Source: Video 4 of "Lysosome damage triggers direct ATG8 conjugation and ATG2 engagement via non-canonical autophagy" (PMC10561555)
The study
The authors damage lysosomes in cultured cells with chemicals and ask how ATG8 proteins, the family of autophagy proteins that includes LC3A and can be attached to membrane lipids, respond, and by which pathway.

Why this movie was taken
It is part of the live-cell imaging used to follow LC3A soon after lysosome damage, because fixed samples do not preserve its localization well. It shows a small cropped region of MCF10A cells (human breast epithelial line) expressing GFP-LC3A and treated with LLOMe (250 μM), a lysosome-damaging agent. There is one panel and one marker, GFP-LC3A; no lysosome or other organelle marker is shown. The display is greyscale and appears inverted, so darker should mean more GFP-LC3A. Image stacks were taken by spinning-disc confocal every 30 s; the red clock is min:s and runs from 00:00 to 23:00. Whether 00:00 is exactly when LLOMe was added is not stated. No scale bar is visible; the acquisition pixel size was 108 nm, but whether the crop was rescaled is not stated.

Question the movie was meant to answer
How does the distribution of GFP-LC3A in the cell change over time during LLOMe treatment, and what do any labelled structures look like and do?

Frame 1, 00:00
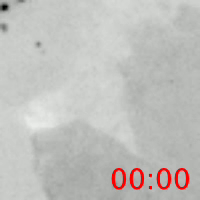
These MCF10A epithelial cells hold most of their GFP-LC3A as a soluble pool at this point, with little sign of a widespread response to lysosome damage. The signal is nearly smooth across neighbouring cells, whose differing levels probably reflect expression or thickness and make their borders visible. A few puncta already stand out in the cell at the upper left, and the cell on the right has one barely detectable spot. These could be basal autophagosomes, protein aggregates or early damage sites; without a lysosome marker, and with the time of LLOMe addition unstated, I can't tell.

From other work, ATG4 trims LC3A to expose a C-terminal glycine, and ATG7, ATG3 and the ATG12–ATG5 complex, usually with ATG16L1, attach it to a membrane lipid. Lipidation turns a diffuse protein into a membrane-bound one. LLOMe accumulates in lysosomes, where cathepsin C converts it into membrane-disrupting polymers. The leaking lysosome may then be enclosed by an LC3-bearing autophagosome (lysophagy), or LC3 may be conjugated directly onto its single limiting membrane.

The experiment asks whether LC3A leaves the cytosol for membranes, how fast, and in what form. Rings, tubules or dots would be informative, but shape alone would not identify the pathway.

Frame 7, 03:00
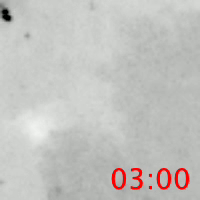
The cells still keep LC3A mainly in the cytosol: three minutes in, there is no sustained wave of new puncta, rings or tubules. Either lysosome damage has not yet reached the level that triggers lipidation, or conjugation is under way but too sparse to see. From other work, LLOMe must first be taken up and polymerised by cathepsin C, so a lag would be expected.

The few bright puncta in the upper-left cell are mobile. Two of them approach from about 01:30 and lie touching by 03:00, which fits vesicles carried along microtubules and weakly disfavours fixed aggregates. Contact does not show fusion, and their stronger signal could come from moving into focus. Fainter spots come and go between time points, so I would not count them as recruitment. The cell borders shift and soften, probably through edge movement, overlap or slight defocus.

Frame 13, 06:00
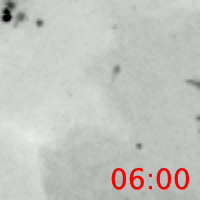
The cells are now starting to concentrate LC3A on discrete structures, probably the first membrane recruitment after lysosome damage. From about 03:30, puncta appear asynchronously in the right-hand cell, and from 04:30 more gather beside the pre-existing bright pair in the upper-left cell. Several last for successive time points, and some strengthen over 1–2 minutes, so they are no longer just flicker. Gradual strengthening fits LC3A conjugation onto individual organelles as each is affected, although movement into focus could contribute. The cytosolic pool shows no obvious loss, so only a small fraction has probably moved.

By 06:00 one punctum has a thin tail, and a tapered structure extends in from the right-hand cell's far side. These could be LC3A-bearing tubules drawn from vesicles, perhaps by microtubule motors, or fast vesicles smeared during stack acquisition; their persistence would help decide. The touching pair is still resolved as two, so contact has not ended in fusion. Direct lysosomal conjugation and lysophagy both remain possible.

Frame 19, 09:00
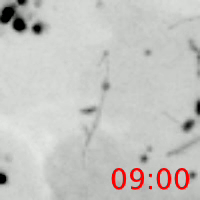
The cells are now drawing LC3A-positive membrane into tubules, while recruitment to vesicles intensifies. The tailed punctum keeps its tail from 06:00 and lengthens it several-fold by 09:00, so stack smearing no longer explains it. Steady growth from a persistent body suggests a motor pulling membrane along a microtubule. A side branch appears by 08:00, and by 09:00 it looks like a separate rod beside the main tubule. That could be scission, or a link too thin or out of focus to see. A finer process also extends from the body's opposite side.

The right-hand cell briefly brings in a bright vesicle at 06:30 with a tail pointing the same way as the tapered structure seen at 06:00, so that structure may have been its leading tubule; by 07:00 it has drawn back. Another vesicle strengthens in place before a thin tail appears, and further tubules reach in from the cell's far side by 09:00. The upper-left vesicles brighten greatly. The touching pair now merges visually, though saturation could hide a boundary.

In other work, damaged lysosomes form tubules that can be sorted into vesicles (PMC12459091). This favours LC3A on a lysosomal membrane over newly forming phagophores, but autolysosomes can tubulate too.

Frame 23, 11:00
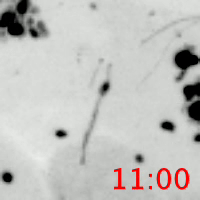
The cells are now loading much more LC3A onto membranes whose tubules grow, bend, withdraw and regrow within a minute. The central tubule keeps its length but strengthens along with its parent body, so LC3A is still accumulating on existing membrane, presumably by continued lipidation. The body's opposite, finer process reaches far toward the right-hand cell's upper side by 10:00, then is reduced to a stub by 11:00, through retraction or breakage. In the right-hand cell, another tubule makes a sharp turn by 09:30, shrinks to a short piece by 10:00, regrows along the same line by 10:30 and is gone by 11:00, leaving a bare vesicle at its base. Motor pulling and release, opposed by membrane tension, would explain this, and the shared line hints at a fixed track.

The rod beside the central tubule rounds up by 09:30 and moves away, so it is now a separate carrier, though its origin by scission remains unproven. Large LC3A-rich bodies enter the right-hand cell's visible region, one extending thick, short-lived tubules; saturation prevents judging whether they are swollen or clustered. The cytosol there and in the upper-left cell looks paler, but hardly changes in the lower-left cell, where few bodies form. That favours LC3A depletion over bleaching.

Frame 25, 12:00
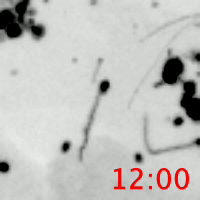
The cells are now extending LC3A-positive tubules fast enough to follow. In the right-hand cell, a vesicle with no visible tubule at 11:00 has a straight one by 11:30. By 12:00 that tubule has roughly doubled in length and turned sharply, along the line and at nearly the corner that the tubule there followed at 09:30. Regrowth along a former path fits a motor-pulled tip switching between crossing microtubules that have stayed in place, though neither motors nor tracks are labelled. LC3A appears along the new length within 30 s, so lipidated LC3A probably flows in from the parent membrane rather than being conjugated there from scratch.

A much fainter tubule nearby also lengthens while its curved neighbour barely changes, so each is driven separately. The central body loses its upper stub and strengthens, while its long tubule briefly looks double, then kinked; this could be a branch, two strands or movement during the stack.

A bridge joins one large body to its neighbouring cluster at 11:30 and shortens as they approach, without proving continuity or fusion. A thick tubule on that body persists throughout, so not all are short-lived as I suggested.

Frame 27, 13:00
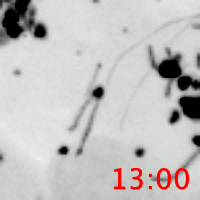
The cells are now pulling several tubules from the same LC3A-rich region, each starting and stopping independently. Two faint tubules show this: one lengthens by 12:30 then nearly stalls, while its neighbour accelerates and extends far past its former tip. Tips pulled by separately engaging motors would explain this better than one cell-wide force.

Beside the central body, a second tubule grows until the pair looks like a V. It may sprout from the body, but the faint rod alongside has a nearly fixed upper end and could simply be lengthening past it. The original tubule shortens slightly by 13:00 while its tip strengthens.

The right-hand cell withdraws its sharp-cornered tubule completely: by 12:30 the parent vesicle is bare, and it stays bare at 13:00. A different tubule now runs in below it from the cell's far side and bends by 13:00; its source is out of view, so it is probably another organelle's and not the old tubule on a new course. A large body now bears several projections, and its neighbouring cluster separates into distinct bodies, so at least some of that contact was not fusion.

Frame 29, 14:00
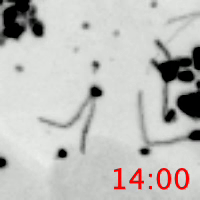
The cells are now turning their tubule network over quickly, with some LC3A-positive tubules collapsing while others shoot out. The two long faint tubules withdraw at different moments: one loses most of its length by 13:30 and then holds, while the other shortens modestly, then sharply by 14:00. Motor release followed by tension-driven recoil would explain this, though breakage or loss of focus could contribute.

In the right-hand cell, the vesicle left bare at 12:30 sends out a short tubule by 13:30, which lengthens about fivefold by 14:00 and turns close to the corner its earlier tubule used at 12:00, beside a punctum. The lower tubule from the far side coexists with it at 13:30 and is gone by 14:00. Renewed use of one corner by the same vesicle suggests a lasting crossing between tracks. The large body's downward tubule reaches a neighbouring vesicle, but contact alone does not show fusion.

The central body's outer tubule now joins the body and extends around a bend. The rod's upper part separates from it and compacts into a punctum by 14:00, suggesting scission, although two overlapping tubules remain possible.

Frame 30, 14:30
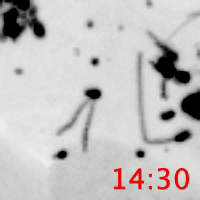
The right-hand cell's cornered tubule keeps extending, and its parent vesicle now follows it. The tubule's upright arm gains about 70% in length in 30 s, while the vesicle moves toward the corner and shortens the other arm. Net length still rises, so membrane is being added and not just shifted. A motor-pulled tip whose tension tugs the parent would fit, although the vesicle could have its own motors. The corner hardly moves as the nearby punctum drifts away, so that punctum probably isn't the anchor; crossing tracks remain a better guess.

The large body's downward tubule now ends well short of the vesicle it touched, which stays distinct, so that contact brought no lasting fusion. The same body lengthens its upper projection.

On the central body, the outer tubule withdraws nearly to its former bend, losing more than a quarter of its length, and its end now points straight on, while its partner barely changes. The punctum above is rounder, stronger and slightly farther away, consistent with a separate carrier.

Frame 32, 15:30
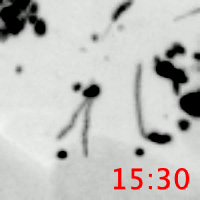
The right-hand cell collapses and rebuilds one LC3A-positive tubule along almost the same path within a minute, which supports a stable underlying track, probably a microtubule. By 15:00 the upright arm is only a hook at the corner, while its parent vesicle elongates and bears a process on the opposite side. By 15:30 that process is gone, the arm has regained most of its length, and the vesicle has reached the corner. Motors pulling on opposite ends could explain this, with one side winning. The vesicle is now two-lobed, but contact with a neighbour is as likely as fusion.

A newly arriving elongated LC3A-rich body also has a faint tubule ahead of it, so tubules may lead whole organelles as well as shed membrane. The large body swaps its downward tubule for a thick spike, and a lobe separates from it.

The punctum apparently returns beside the central body yet stays distinct. The V-shaped pair mostly persists, its outer end bending and then recovering.

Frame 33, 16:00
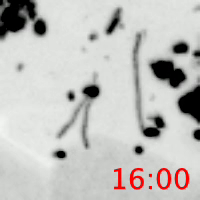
The right-hand cell drives its rebuilt LC3A-positive tubule well past its earlier reach: the upright arm gains about a third of its length in 30 s, while its parent vesicle closes the last gap to the corner. The tubule lengthens without obvious fading, so membrane and lipidated LC3A are probably still flowing from the parent. A slight bend and a faint spot beside the tip may mark another track crossing.

The two-lobed vesicle resolves into two bodies, one at the tubule's base and one just behind with its own short, faint process. This fits contacting neighbours parting, though fission is possible.

The elongated body advances roughly along the line of its faint leading tubule, which is no longer visible. This supports a tubule leading its organelle, perhaps by shortening as the body follows.

The large body loses its thick spike, and the faint tubule entering from the cell's far side almost disappears. The V-shaped pair persists with one arm slightly shorter, the central body regains a faint upper stub, and the nearby punctum moves away again, still distinct.

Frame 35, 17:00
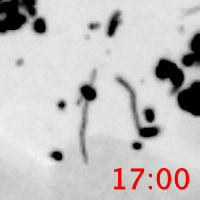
The cells are now redistributing LC3A-positive membrane between tubules, even on one organelle. The central body withdraws the outer arm of its V, to about half by 16:30 and a stub by 17:00, while the inner arm lengthens steadily. Returned membrane could feed the growing arm, but opposite fates on one body mainly argue for local pulling and release.

The right-hand cell's tall tubule straightens at nearly constant length until 16:30, as if taut, then loses about two-fifths of its length by 17:00 and curves toward the central body. Its tip probably lost its hold and recoiled, perhaps onto another track; breakage is possible. Its parent vesicle lengthens slightly, and the neighbour clearly separates.

The elongated body sends out a faint tubule again at 16:30, loses it by 17:00 and barely advances. My 16:00 note put too much weight on such tubules leading their organelle, since this one did not.

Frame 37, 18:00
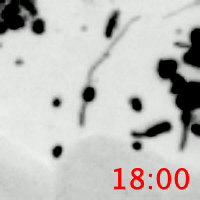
The central body now reverses its pulling: its upper stub lengthens about fivefold over the minute, while its lower tubule falls to under half its length and the remnant of the V's outer arm disappears. Membrane could flow through the body from one tubule to the other. The new tubule is much fainter, so it probably carries less LC3A per length, being thinner or recently drawn from the body. It follows a bent course through a faint spot already present at 17:00, perhaps a small vesicle near its track.

The right-hand cell's curved tubule halves by 17:30, straightening and strengthening, then its upright arm vanishes. Its parent vesicle lengthens and moves back from the corner, trailing a short process. This favours retraction, with LC3A-bearing membrane returning to the parent, over the breakage I left open.

Beyond it, a large body grows a thick tapered tubule. The large bodies now form a chain, but saturation hides whether any have fused. The faint tubule from the cell's far side regrows by 17:30.

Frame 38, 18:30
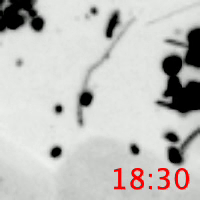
The right-hand cell rearranges its LC3A-positive vesicles faster than 30 s sampling can follow. The elongated parent vesicle and the vesicle above it are gone from their places, and two compact bodies now lie closer to the large bodies. The parent may have rounded up and been carried back, but I can't match identities. A curved tubule reaches the lower one; its end lies where the large body's downward tubule ended, so that tubule could have been swung aside or replaced.

The central body shifts toward its lower tubule, whose tip barely moves, so much of that tubule's shortening may be the body closing on a held tip. The upper tubule keeps its bend and faint spot almost in place while spanning the longer gap to the body. This supports attachment along a track, with only slight withdrawal at its far end.

Elsewhere, the large bodies gain a thin spike and lengthen an existing projection, and the faint far-side tubule advances. The uppermost body in the chain rounds up above a narrow neck, which could be contact or continuity.

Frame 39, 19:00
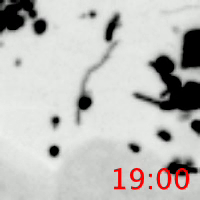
The central body is withdrawing its upper LC3A-positive tubule from the far end, losing over a quarter of its length in 30 s. The bend nearer the body keeps its place, so the tip has probably let go while the rest stays on its track. The lower tubule's tip again barely moves as the body closes on it, which supports my reading of a held end. The nearby punctum moves on with a short tail, still distinct.

In the right-hand cell, the large bodies advance their lower spike into a thick, strong tubule, while another spike and much of the faint far-side tubule withdraw. Their rounded uppermost body shifts outward and grows a short projection, but its neck stretches without parting. This suggests a physical link, though not a shared membrane.

The curved tubule is gone, and an LC3A-rich body now lies near its former far end, perhaps after retraction. The vesicle it met has moved away, apparently spreading into several projections, so no lasting fusion is evident.

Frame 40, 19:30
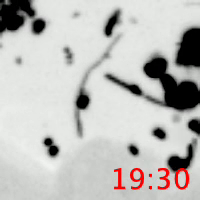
The right-hand cell is now pulling an LC3A-positive lobe out of the large bodies. The lobe at the base of the thick tubule advances about as far as the tip, so the tubule ahead keeps nearly the same length while a thinner, fainter tether stretches behind. This fits motors towing the tip and dragging membrane after it, a better example of a tubule leading its organelle than the one I doubted at 17:00. A weak spot just behind the lobe could be a site of scission, but the tether isn't clearly broken.

The central body lengthens both tubules: the lower one nearly doubles and the upper one partly re-extends. Direct transfer between them can't explain this, so membrane probably comes from the body. My 19:00 tip release was at most temporary, and the lower tip is no longer held.

The nearby punctum now touches the one below, still resolved as two. The uppermost large body's neck thins without clearly parting, and the multi-pronged vesicle now has one thick, hooked arm.

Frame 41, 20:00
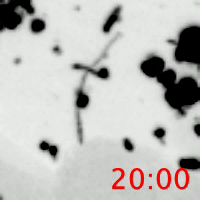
The right-hand cell has apparently cut loose the LC3A-positive lobe it was towing from the large bodies, completing the likely scission I flagged at 19:30. By 20:00 the tether has vanished and the lobe is a compact body, sitting almost exactly where its leading tubule's tip had been. That tubule keeps about its previous length and still points ahead. The whole carrier has therefore advanced along the tubule's course, as expected if motors tow the tip along a microtubule and tension thins the tether until it breaks. The break itself fell between time points, and a tether too faint to see can't be excluded.

The carrier's tubule crosses the central body's upper tubule near its long-held bend, supporting a track crossing there. Both stay continuous, so overlap is likelier than fusion. The central body's lower tubule lengthens slightly.

The large bodies' neck is now a rounded lobe, through membrane beading or a separate vesicle. The hooked vesicle has moved and lost its upright arm.

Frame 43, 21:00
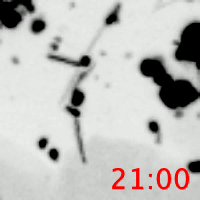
The central body again reverses its balance, while a neighbouring organelle rapidly draws out new LC3A-positive membrane. By 20:30 the body's upper tubule has withdrawn nearly to the crossing carrier, and its lower tubule lengthens by more than half. Tip release above and motor pulling below would explain this. The carrier then moves past the crossing, leaving the upper tubule joined to the body, which supports overlap over fusion.

Between 20:30 and 21:00 the elongated body, now forked at its outer end, extends a very faint tubule toward the carrier. A similar line beyond it reaches beside the central body; if the two are continuous, this is among the fastest extensions yet, probably membrane with sparse LC3A.

A short LC3A-rich body now interrupts the lower tubule near its base. It may be the vesicle that was approaching and has since left its place, or a fragment of the central body. Pale seams suggest the tubule is cut, but overlap is possible; its tip holds still.

The touching puncta separate, so that contact was not fusion.

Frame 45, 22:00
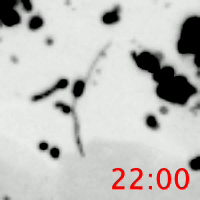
The central body now shifts toward its upper LC3A-positive tubule, which re-extends by well over half between 21:30 and 22:00. Its lower tubule keeps nearly the same length, so the lower tip moves along with the body. This looks more like upward pulling that drags the whole organelle than transfer of membrane from one tubule to the other. The upper tubule runs through a faint spot that has stayed put since 21:00, so it may be following a persistent track.

My 21:00 suspicion that the lower tubule was cut now looks wrong: by 21:30 the short LC3A-rich body has moved aside, leaving the tubule joined to the central body, so it was a separate vesicle overlapping it.

The released carrier redirects its tubule by 21:30, roughly along the faint line beside the central body, then body and tip advance together at similar tubule length. This fits motors towing from the tip onto a new track. That faint line may therefore have been the carrier's own nascent tubule. The elongated body stretches toward its withdrawing faint tubule, then compacts by 22:00, as recoil would predict.

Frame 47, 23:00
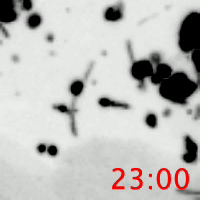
The released carrier reverses direction, apparently by switching which end motors pull. It loses its leading LC3A-positive tubule by 22:30 and overlaps the central body, while a new tubule emerges on the far side. By 23:00 the carrier has passed beyond the central body, with this tubule ahead of it. Both bodies remain distinct, so they probably crossed without fusing.

The central body's upper tubule collapses by about three-quarters, then partly regrows. The faint spot on its former path stays put without it, so that spot is a separate structure. The lower tip holds until 22:30, then withdraws. The uppermost large body replaces a thick projection with a thin tubule, with another short process opposite.

Over the movie, the cells went from mostly diffuse LC3A to LC3A-rich bodies and rapidly remodelled tubules that extend, retract and occasionally appear to split. The response is uneven: the two lower cells keep a stronger diffuse pool and show few bodies in view. This fits conjugation onto damaged lysosomes, but without a lysosome marker or pathway test autolysosomes remain possible.

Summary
These MCF10A cells move LC3A from a mainly soluble pool onto membranes that are remodelled into tubules. From other work, LLOMe polymers breach lysosomes, and ATG12–ATG5 attaches LC3 to membrane lipid with ATG16L1 or, on damaged lysosomes, TECPR1 (PMC10813570). Here LC3A was mostly diffuse until about 03:00, apart from a few existing puncta. Recruitment began asynchronously from about 03:30, tubule-like tails appeared at 06:00, and tubules were clear by 09:00. By 12:00 the bodies were LC3A-rich. Until 23:00, individual bodies extended and withdrew tubules within 30–60 s, often with opposite fates on the same body, as with the V-shaped pair between 16:00 and 17:00. One vesicle in the right-hand cell sent tubules around nearly the same corner at 12:00 and 14:00, after a tubule there had done so at 09:30. One LC3A-rich lobe apparently separated between 19:30 and 20:00 and later reversed direction. Motors pulling membrane along microtubules, opposed by tension, would probably explain this; in other work, damaged lysosomes' tubules move along microtubules, with dynein–dynactin retracting them (PMC12459091). The cytosol paled strongly in the upper-left and right-hand cells but hardly at all in the lower-left cell, which has few bodies in view. This favours LC3A depletion over bleaching, though thinning or movement of the cells could contribute.

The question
The movie clearly answers the descriptive question. GFP-LC3A changes from diffuse (00:00) to bright bodies with long, dynamic tubules (12:00, 16:00, 19:00), still present at 23:00. The tubules grow, bend, retract, regrow and occasionally seem to split. Timing after LLOMe is only partly answered, because the clock's relation to addition is unstated; another LLOMe field from the study begins recruiting at a similar clock time. The movie doesn't show that LLOMe caused the change, since there is no untreated control, nor identify the membranes or the conjugation pathway. Damaged lysosomes fit best, but autolysosomes remain possible. Saturation limits judgments of swelling and fusion, and 30 s sampling misses fast events.

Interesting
1. One body's tubules can have opposite fates (16:00–17:00, 17:00–18:00, 20:00–20:30), yet new tubules reuse old paths (09:30, 12:00, 14:00). This suggests local pulling and release along lasting tracks rather than cell-wide force. I'm fairly sure of the behaviour, less of the mechanism. Label microtubules, image faster, and acutely inhibit kinesin or dynein.

2. A lobe seems to be towed out, released (19:30–20:00) and later sent back the other way (22:00–23:00). Damaged organelles may export LC3A-bearing membrane. Confidence in the break is moderate, because a faint tether could persist; another movie of the study shows tubules giving way to strings of vesicles, whereas most here retract. Photoactivate membrane on the parent, and co-image LAMP1 with a luminal dextran to learn what leaves.

3. LC3A-positive bodies repeatedly touch or cross and then separate, including the puncta parted at 21:00 and the carrier passing the central body by 23:00. Contact may seldom lead to fusion at this stage. Confidence is moderate for isolated bodies and low for the saturated clusters. Test content mixing with two dextran colours, and compare untreated cells.

